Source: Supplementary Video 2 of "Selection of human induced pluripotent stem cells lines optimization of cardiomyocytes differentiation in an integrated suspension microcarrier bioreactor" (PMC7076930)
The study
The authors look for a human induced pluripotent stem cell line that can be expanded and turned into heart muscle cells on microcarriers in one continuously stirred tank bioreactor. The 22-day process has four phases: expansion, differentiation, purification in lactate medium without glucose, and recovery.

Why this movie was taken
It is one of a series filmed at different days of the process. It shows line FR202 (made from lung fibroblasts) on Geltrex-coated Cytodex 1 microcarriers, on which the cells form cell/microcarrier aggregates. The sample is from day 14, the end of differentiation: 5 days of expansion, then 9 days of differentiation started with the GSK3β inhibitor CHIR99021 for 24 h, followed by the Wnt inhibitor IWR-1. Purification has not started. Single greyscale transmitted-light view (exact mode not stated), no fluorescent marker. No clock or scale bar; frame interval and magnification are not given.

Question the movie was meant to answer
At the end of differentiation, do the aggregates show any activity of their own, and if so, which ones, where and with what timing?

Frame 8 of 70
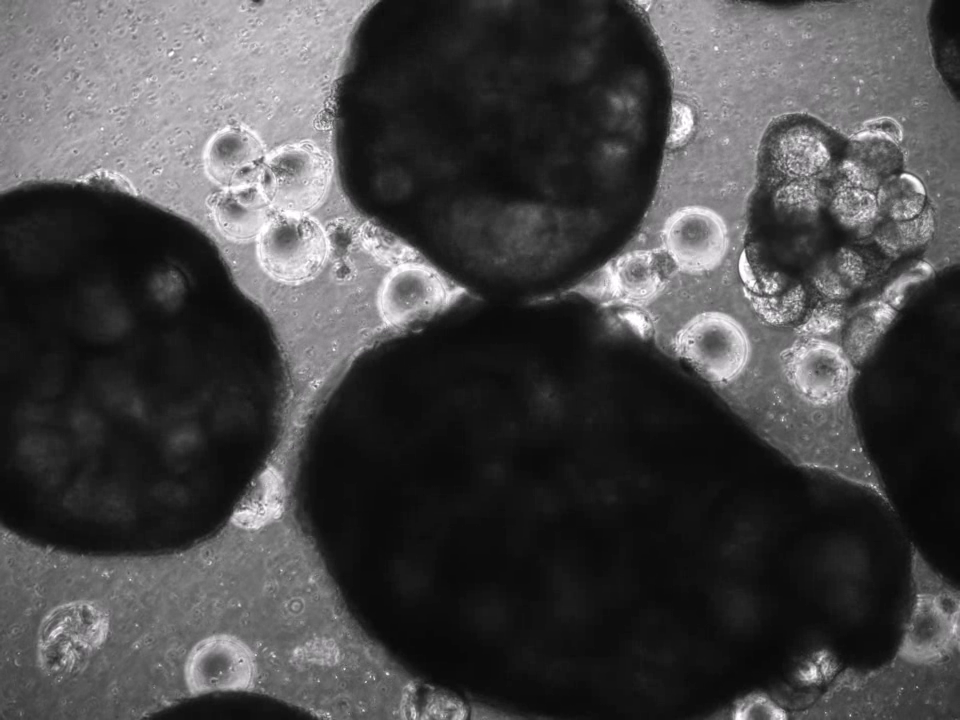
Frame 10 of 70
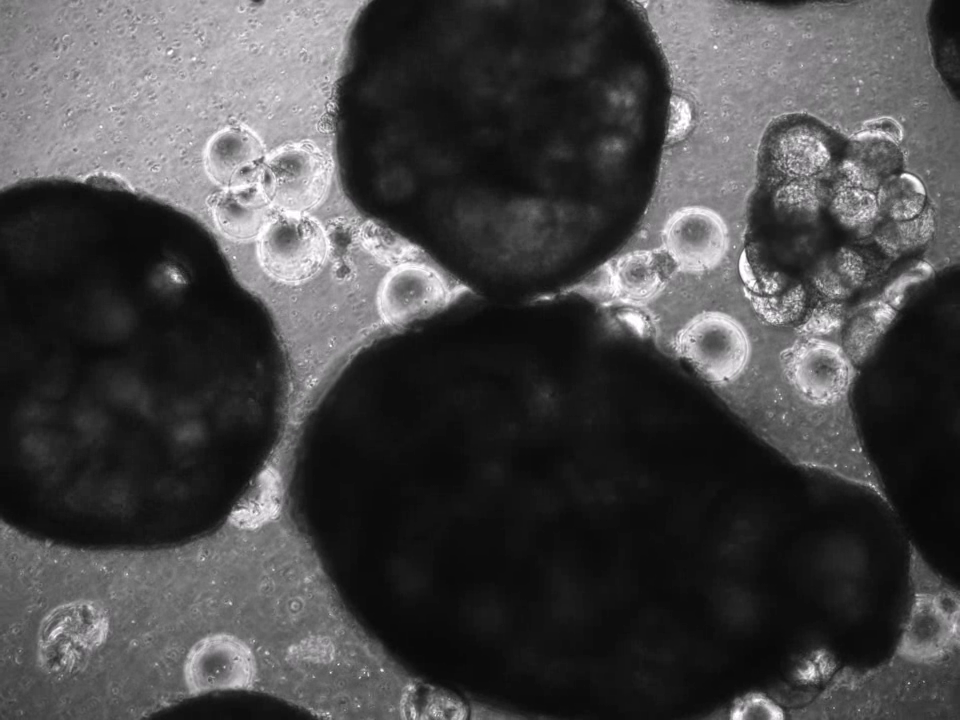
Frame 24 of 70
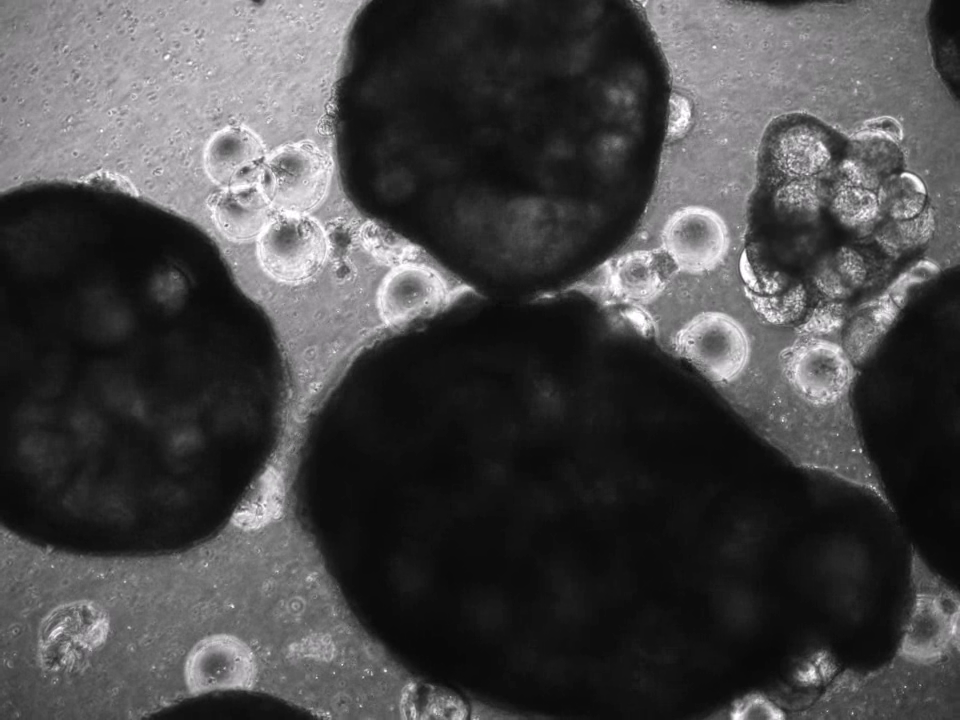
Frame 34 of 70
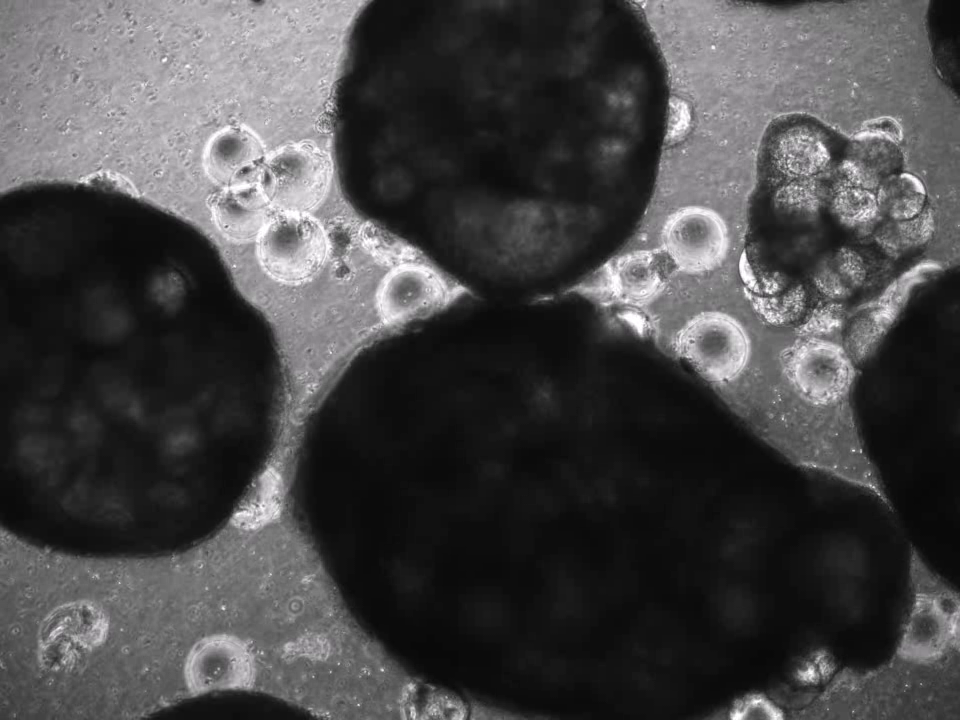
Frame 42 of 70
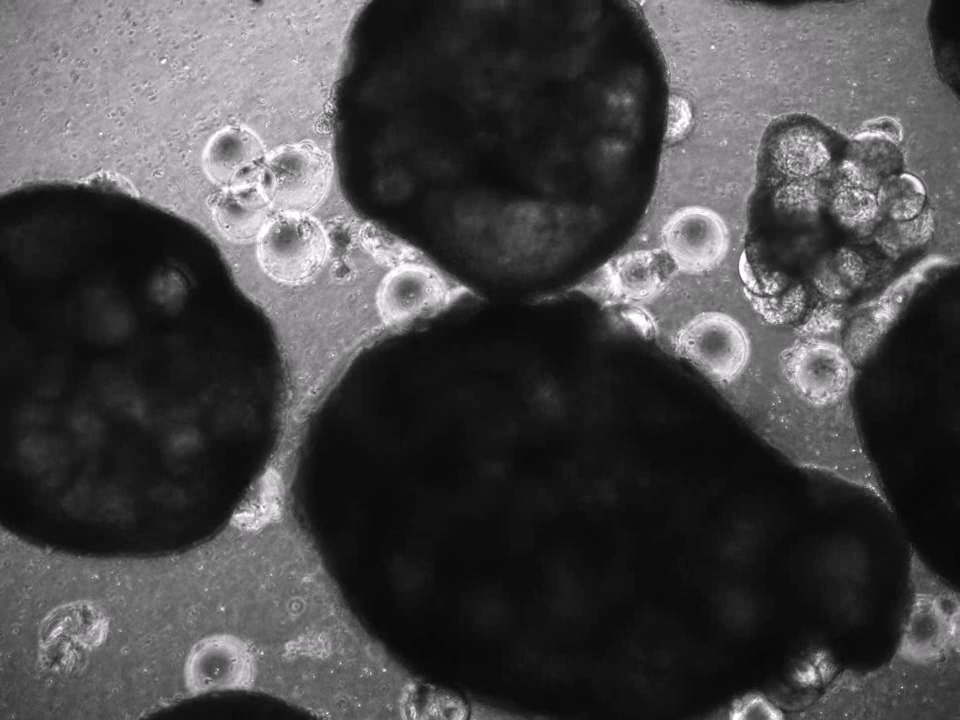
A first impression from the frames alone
The first-moving aggregate draws its flank in two to three frames after every flank beat of the long aggregate. Seen: the beat times in the notes put the long aggregate's flank in at 7, 14, 24, 33, 42, 51 and 59, and the neighbour's flank in at 9, 17, 26, 35, 44, 53 and 62. The lags are 2, 3, 2, 2, 2, 2 and 3 frames, although the long aggregate's own intervals vary from 7 to 10. The summary treated beats as unshared and did not compare this pair. Inference: the pair may be loosely phase-locked, perhaps because the long aggregate tugs on material bridging the gap and stretch advances the neighbour's next beat. Two independent pacemakers with nearly equal periods would also hold a steady lag over eight beats, so this is only suggestive.

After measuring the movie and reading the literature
Two neighbouring heart-cell clumps probably beat independently
One clump of lab-grown heart cells beat two to three frames after its neighbour in seven of eight beats but not after the eighth, and its beats were predicted somewhat better by its own rhythm than by the neighbour's, so the apparent following is most likely two similar rhythms slipping past each other, although the film is too short to rule out a weak link.

What cannot be tested comes first: no recording of hundreds of beats exists, and nobody separated the pair. With eight beats, coupling can be made unlikely but not excluded.

All four large aggregates I tracked at day 14 beat. The long aggregate's facing flank goes in at 7, 14, 24, 33, 42, 51, 59 and 67; the left one's at 9, 17, 26, 35, 44, 53 and 62. The first reader's times are right, with one beat left out. The background hardly moves.

That extra beat matters. At 67 the long aggregate contracts at usual strength and the left flank stays still through frame 70. So the left follows within two to three frames in 7 of 8 beats. The last lags run 2, 3, at least 4, as the long aggregate speeds up while the left keeps to nine frames.

As a positive control I used the long aggregate's lobe and flank, which are one body. Their lag is steady (SD 0.17 frame), their intervals match (correlation 0.97), and the lobe predicts the flank far better than the flank's own rhythm does. The neighbouring pair gives SD 0.61, and the left's own rhythm predicts it better in 5 of 7 beats (6 of 6 without the beat cut off at frame 1). In other movies 0 of 4 pairs keep a fixed lag.

Some measurements go the other way. Seven lags this tight occur by chance in 4% of simulated independent pairs, 6% with the eighth added at its minimum; only clock-like pacemakers (13%) or allowing for pair choice (23%) make it ordinary. Intervals of the two correlate at +0.73 (p 0.11), robust to five of six omissions. The non-adjacent pair I compared is looser than this one.

The tugging idea has a real kernel. At each long-aggregate beat the gap material, a bead on the left flank and the left flank shift towards it (2.5, 1.9, 0.7 px), and the left outline bulges in 8 of 8 beats. But a separate bead shifts 0.6 px as well, so moving medium may suffice, and being jostled is not being paced. The cause is untested.

The paper says only that aggregates beat; all its figures and supplements were opened and none plots timing between aggregates. The nearest paper already shows unloaded human cardiac spheroids beating independently and synchronising under compression (PMC8313529). This pair most likely belongs to the independent case (about 80%).

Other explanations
(a) Weak or intermittent mechanical coupling with slips: about 15%. For: motion crosses the gap. At long-aggregate beats the long flank patch shifts +3.8 px, material in the gap +2.5, bead on the left flank +1.9, left flank edge +0.7, left interior +0.6, against -0.1 to -0.6 px in quiet frames; the left outline bulges outward at 8 of 8 long beats (mean +0.92 versus -0.09 px, p = 3e-5). Points (a)-(c) above. Against: a separate bead near (225,670) also shifts +0.63 px, so moving medium may explain the displacement of the left aggregate; the full-strength beat at 67 brought no left beat within 3 frames; passive motion is not pacing.
(b) Electrical conduction through bridging cells: about 3%. For: fuzzy material in the gap. Against: 1:1 conduction should keep a fixed delay as lobe to flank does (SD 0.17); it does not.
(c) Imaging artefact for the beats: about 1%. Background stable, aggregates move at different frames; edge glare should shift the left edge inward, not outward (inference).
(d) The left drives the long one (lag 5-7 frames): direction cannot be told from near-equal periods; counted within (a).

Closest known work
Nearest: PMC8313529 (opened, passages): hiPSC cardiac spheroid pairs not touching each other beat independently without compression (0.86 and 1.54 Hz) and synchronise at once when linked by a compressed plate. Same: neighbouring human cardiac aggregates and the mechanical-coupling question. Differs: imposed load, longer record, clear frequency capture. Left as new here: only a passive sub-pixel displacement of a neighbour across an unloaded gap, without demonstrated pacing.
PMC5797104 (opened, passages): theory of mechanical entrainment, reviewing neonatal cells about 100 um apart on gel that synchronise through substrate deformation, about 15 min to pace; predicts slips near entrainment, which is the coupled reading of this movie. Differs: single cells on elastic gel.
PMC12900431 (opened, passages): phase response of hiPSC-CM spheroids to optogenetic stimuli. Differs: electrical, controlled stimulus.
PMC4183116 (opened, passages): cardiac microcarrier aggregates; percent beating, nothing returned on timing between aggregates.
PMC517946 and PMC8178324 (not opened; search openings): synchronisation after contact or clustering.

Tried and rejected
Image drift and repeated frames: none. Edge glare: wrong sign. Simple 1:1 pacing: fails at frame 67 and falls short of the lobe-to-flank positive control. Fixed lag as a general property of neighbours: 0 of 4 pairs elsewhere. My earlier use of the left/right-edge pair as an equal match was too strong: its lag is looser. The tightness test alone does not decide. First patch-registration run crashed, redone with another method; some interior patches drift slowly there, so only means against quiet frames were used. The lower-left aggregate was not tracked.

